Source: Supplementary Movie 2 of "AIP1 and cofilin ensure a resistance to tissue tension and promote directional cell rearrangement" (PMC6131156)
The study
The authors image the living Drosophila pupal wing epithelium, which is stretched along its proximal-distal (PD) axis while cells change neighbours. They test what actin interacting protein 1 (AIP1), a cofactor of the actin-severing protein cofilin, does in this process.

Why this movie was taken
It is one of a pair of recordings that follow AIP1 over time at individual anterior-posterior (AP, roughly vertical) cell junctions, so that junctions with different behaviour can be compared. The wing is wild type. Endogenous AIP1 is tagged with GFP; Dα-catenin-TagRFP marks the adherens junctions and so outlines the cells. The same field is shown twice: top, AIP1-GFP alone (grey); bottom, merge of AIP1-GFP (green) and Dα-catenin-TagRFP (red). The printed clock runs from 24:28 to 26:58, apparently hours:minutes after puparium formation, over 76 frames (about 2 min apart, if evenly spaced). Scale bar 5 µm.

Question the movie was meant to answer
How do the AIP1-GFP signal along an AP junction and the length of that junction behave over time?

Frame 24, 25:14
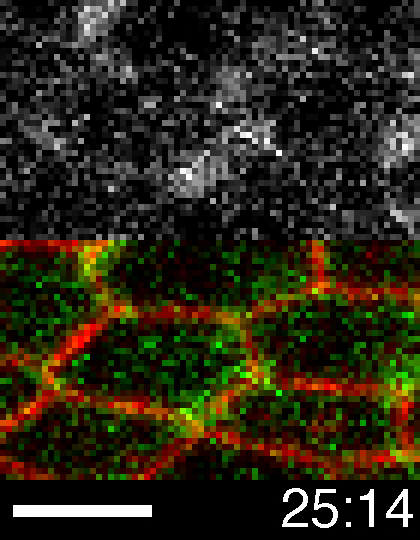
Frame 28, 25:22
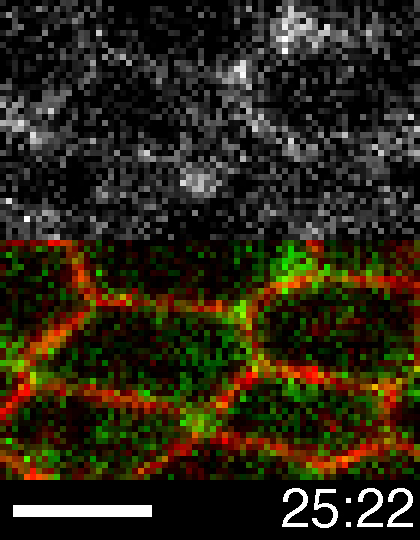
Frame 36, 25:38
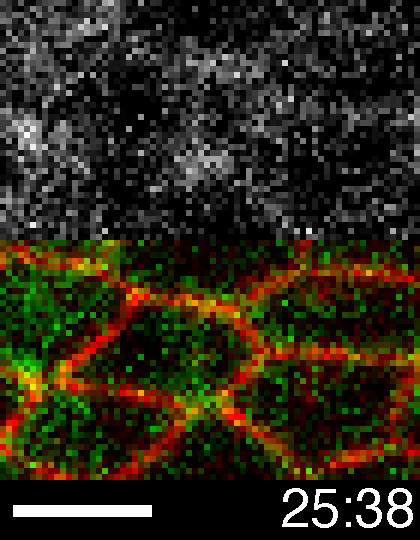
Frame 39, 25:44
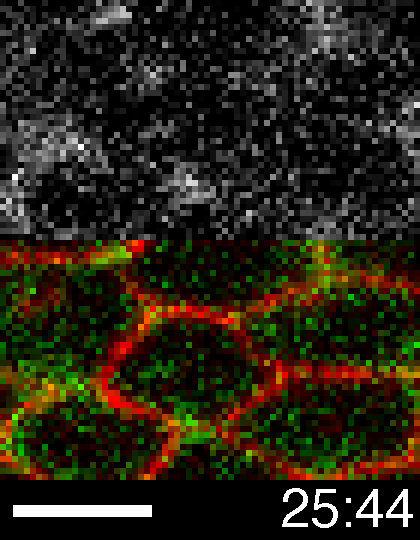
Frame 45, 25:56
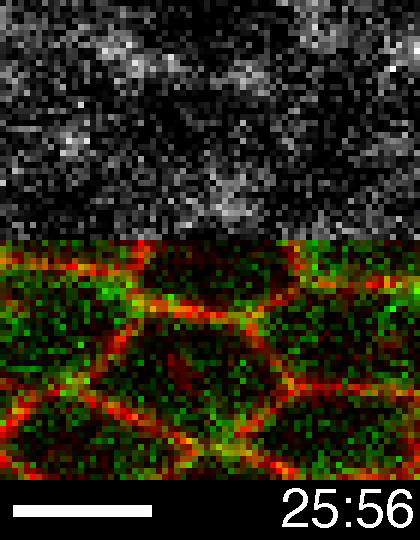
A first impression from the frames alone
Two neighbour exchanges fire almost together at opposite ends of one shared border, so both flanking cells swap partners without changing neighbour number. Seen: the far-end AP contact and the small lower AP contact both reach a point at about 25:26. Both resolve into PD contacts by about 25:34-25:38, and they sit at the two ends of the same border. Tracing the outlines, the left elongated cell loses its distant neighbour and gains the bottom cell, while the lower-left cell loses the lower-right cell and gains the upper-left cell. Each loses one partner and gains one, and the left cell appears six-sided before and after. Notes 8-9 describe the two events separately and do not treat them as a pair. Inference: one exchange may load the border and help trigger the other, so the cells move as a paired unit that preserves packing. Two independent exchanges in a busy tissue could also coincide by chance in a single example.

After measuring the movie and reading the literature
Two nearby cell swaps, probably coincidence
In one stretching fly wing, the two ends of one cell border swapped neighbours within about six minutes, but the matching pair in the sister movie was about 42 to 46 minutes apart, and with only these two pairs nothing shows that one swap triggers the other.

The test that would decide this cannot be run here: timing at both ends of many borders against shuffled times, or cutting one contact. Two border pairs are in view, one per movie. Close timing appears in 1 of 2.

During pupal wing extension, cells stretched along the proximal-distal (PD) axis give up vertical contacts and gain horizontal ones. The first reader saw two such exchanges at opposite ends of one border and suggested a linked pair.

Both exchanges are real. I tracked nine cells through 76 frames and measured each new contact minus the old one. On the left, the central and far-left cells part and the upper-left and lower-left cells meet. Below, the lower-left and lower-right cells part and the central and bottom cells meet. Fitted crossings are about 6 min apart, lower first, although that lead is absent in 2 of 8 segmentation settings. The central cell has six neighbours in 71 of 76 frames. The lower-left cell is cut by the frame edge in all 76, so its number is unknown.

The coincidence is looser than described. The lower contact was near a point in frames 1-10, reopened, and was near a point again in frames 22-29; only the left one newly collapses at 25:24-25:32. Before the event the lengths are uncorrelated (-0.03), although their frame-to-frame changes correlate weakly (0.36), which leaves room for a shared influence.

In movie 1 the same geometry exchanges 42-46 min apart, and the second exchange is not stable. This speaks against tight coupling without excluding weak coupling.

Conserved neighbour number is not evidence: a cell that loses one partner and gains another nets zero whatever the delay. A shared contraction is possible, but the border shortening and the area dip come mostly after both crossings. AIP1 peaks at the left crossing, as in the paper's Fig. 1f, but not at the lower one, which I cannot explain.

The paper uses this movie for a different, stable junction; the figures and supplements opened treat rearrangements one junction at a time or as rates. The nearest paper opened, PMC4574473, describes PD rows of correlated movement linked to exchanges in this tissue. What remains new is the timing of two pairs, from a limited search.

I conclude that two ordinary exchanges probably fell close together under common stretch (about 70%). Seen: times and topology. Untested: cause.

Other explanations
1. Shared local cause, such as a row slide or an apical contraction of C (about 18%). For: C-LL shortens from about 5.4 µm (frames 29-33) to 2.9 µm (frame 40), then partly recovers; C's area falls from about 22-23 to 18-19 µm²; increments correlate 0.36 before the event; sliding PD rows are reported in this tissue (PMC4574473). Against: C's area is at a local high at frame 28 (25 µm²) and lowest at frames 37-41, after both crossings; a dip to 17 µm² at frame 49 brought no exchange. Not tested: a slide of rows wider than this field.
2. One exchange triggers the other (about 10%). For: 6-min gap and a likely lower-end lead. Against: the lead vanishes in 2 of 8 settings; mean C-LL is steady at 5.4-5.7 µm in frames 11-30, before the crossings; the lower end was poised for about 14 min beforehand; movie 1 gap is 42-46 min. Tension was not measured.
3. Misassigned cells or segmentation artefact (about 2%). Against: crossings in 8 of 8 settings, topology visible by eye and kept to frame 76. For: FL is mostly only partly in view.

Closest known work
Nearest: PMC4574473 (eLife 2015, passages opened), same tissue. PD-oriented rows, 3-7 triangles long, of correlated shear and rotation fluctuate over minutes; the authors read them as rows sliding, with cells engaging in T1 transitions. Differs: the passages read do not time exchanges at the two ends of one border, and its sliding T1s have similar orientation for lost and gained borders, while here AP contacts are lost and PD gained.
PMC10284850 (Sci Rep 2023, passages opened): in a simulation, T1s may trigger nearby T1s ("chaining"). Same idea as the first reader's; no wing data.
PMC6037471 (eLife 2018, passages opened): germband vertices slide and are not physically coupled across a contracting interface. Differs: ends of one shrinking interface, not two exchanges on a lasting border.
PMC5703647 (abstract only): exchanges driven by stochastic length fluctuations. PMC11500814 (abstract only): transiently stable fourfold vertices. PMC6131156: source paper.
Left as new: only the timing of two border pairs (about 6 min and 42-46 min), too few for a claim.

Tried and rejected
Segmentation artefact: rejected for both movies, 8 of 8 settings each. Duplicate or spliced frames: none. Same cells in both movies: best template match 0.66, against 1.0 for a self-match and 0.70 for the next frame; drift uncorrelated; no overlap shown, shared recording not excluded. Apical pulse of C as driver: timing does not fit. Shared AIP1-GFP pulse at the two ends: not found (r = -0.26). I then checked this GFP measure on movie 1's exchanging junction, where it rises from 1.36 to 3.21 at frames 41-45 and falls to 1.6, as in Fig. 1f; main-movie left end also peaks at crossing, the stable C-R junction stays at 0.8-2.1, and the lower end has no peak at its crossing. The lower end therefore does not look like a typical exchange in AIP1, which I cannot explain. Dislocation-glide literature: one search, nothing on epithelia.

